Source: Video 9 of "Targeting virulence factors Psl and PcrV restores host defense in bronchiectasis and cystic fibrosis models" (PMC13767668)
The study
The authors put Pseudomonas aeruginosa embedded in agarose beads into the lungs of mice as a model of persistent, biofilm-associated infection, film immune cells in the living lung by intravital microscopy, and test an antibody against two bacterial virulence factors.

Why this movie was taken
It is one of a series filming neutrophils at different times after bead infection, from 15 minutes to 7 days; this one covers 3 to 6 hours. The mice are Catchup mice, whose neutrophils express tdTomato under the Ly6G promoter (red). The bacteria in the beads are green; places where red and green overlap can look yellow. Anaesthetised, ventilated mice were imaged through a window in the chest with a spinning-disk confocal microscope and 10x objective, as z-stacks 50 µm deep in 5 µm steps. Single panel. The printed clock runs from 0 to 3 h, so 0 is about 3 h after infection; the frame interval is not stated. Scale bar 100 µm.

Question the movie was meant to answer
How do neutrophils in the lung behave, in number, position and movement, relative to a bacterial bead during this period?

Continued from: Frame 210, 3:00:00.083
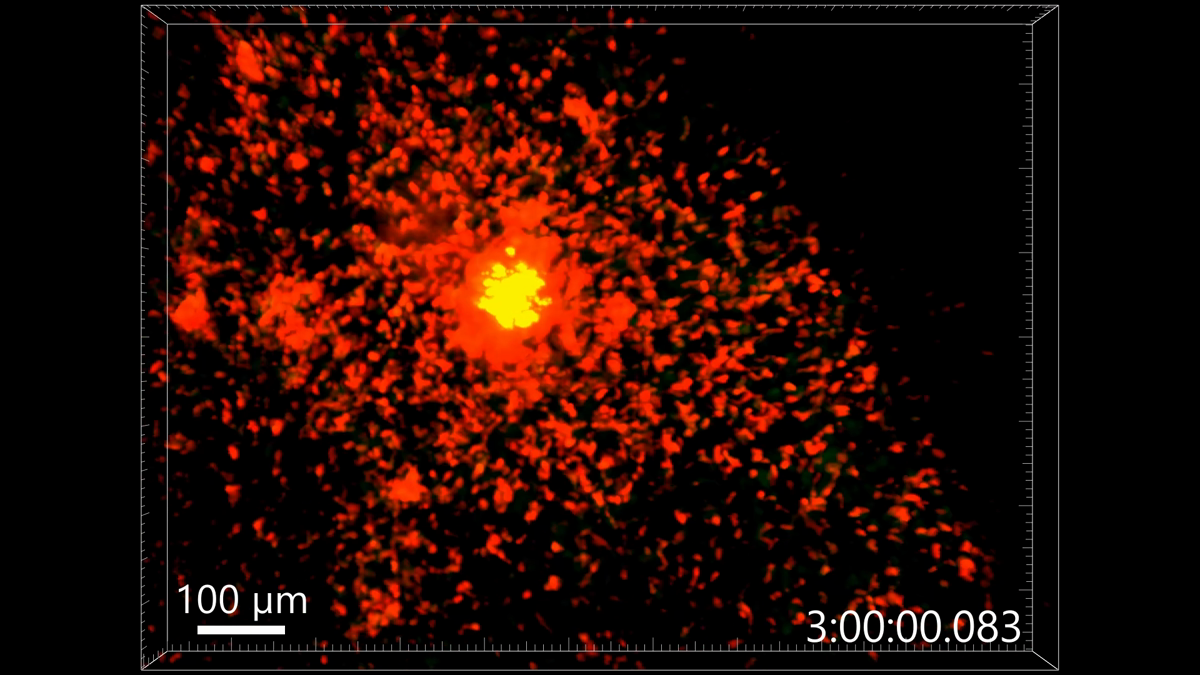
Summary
Neutrophils slowed in lung capillaries can quickly adhere, crawl and enter airspaces when bacteria are sensed; a cluster held in agarose is hard to engulf, so they mass around it. At the start, about 3 h after infection, hundreds of neutrophils were scattered through the tissue and few touched the bacteria. They accumulated across the patch by 0:18, probably from blood and nearby capillaries, then concentrated at the bacteria from about 0:28 to 0:39. From 0:50 to 1:02 they filled a neighbouring dark gap, probably an airspace. A nearly continuous cuff surrounded the cluster by about 1:17, and by 1:36 tdTomato overlapped all of it. The swarm-like centre then held a plateau, about 160–170 µm across, through 3:00, so arrivals and losses were probably balanced. Relay signalling and its later braking by receptor desensitisation, known from other tissues (PMC9038224), could explain this sequence but were not measured. The bacterial cluster went from about 65 to 75 µm and never shrank, which suggests containment without visible clearance.

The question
The movie answers this partly. Neutrophil number and position are clear: the area they occupy rises from about 8% to 29% of the tissue by 1:36, then changes little. They gather asymmetrically at the bacteria, encase them by 1:36, and hold a stable cuff at 2:22 and 3:00. Many remain outside in separate groups, so convergence is incomplete. Beyond about 400 µm they become sparser after about 0:36, which fits inward movement but could also be loss or a depth change. Movement is less clear. Where cells can be matched between frames 52 s apart they mostly shift only 2–3 µm per minute, so many crawl slowly or are arrested; longer paths and fast circulating cells are not resolved, least of all in the packed centre. Overlap cannot separate covering, invasion and uptake. In the companion movie from 15 minutes to 3 h, another bead is still almost bare of neutrophils at the end, which agrees with the start here; at 24 h another shows a persisting neutrophil mass over small bacterial remnants. Neither is the same bead, and there is no sterile-bead movie. In rats, sterile beads alone drew a moderate neutrophil influx and infected beads more (PMC5478716), so bacteria need not account for all of this response.

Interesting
1. Secondary neutrophil clumps persist just outside the cuff and 200 µm or more away (2:22, 3:00). They may be minor swarms at undetected bacteria or damaged cells, or capillary plugs. The clumps are clear; their cause is uncertain. In the 7-day companion movie, intravenous antibody labels many scattered neutrophils but few of those packed at bacteria, so many scattered cells can be intravascular; the same label here, a brighter bacterial reporter and leukotriene B4 receptor blockade would help separate these.

2. The cuff's inner zone loses single-cell outlines (from about 1:17, smooth from 1:36). Tight packing, neutrophil death or extracellular traps could contribute, but about three quarters of its signal is at the display's maximum, so saturation alone may explain it. Lower exposure, viability dye, extracellular DNA and citrullinated histone staining, and higher-resolution imaging would test it.

3. The bacterial signal widens in two small steps: in the first 10 minutes, while the bead shifts position, so probably a depth effect; and again, from about 72 to 76 µm, between 1:36 and 2:22, after neutrophils have enclosed it, before levelling off. Slow growth followed by restraint is possible, but depth or brightness changes are equally plausible, so my confidence is low. Three-dimensional volume measurement, a bacterial growth reporter, colony counts and neutrophil depletion would test it.

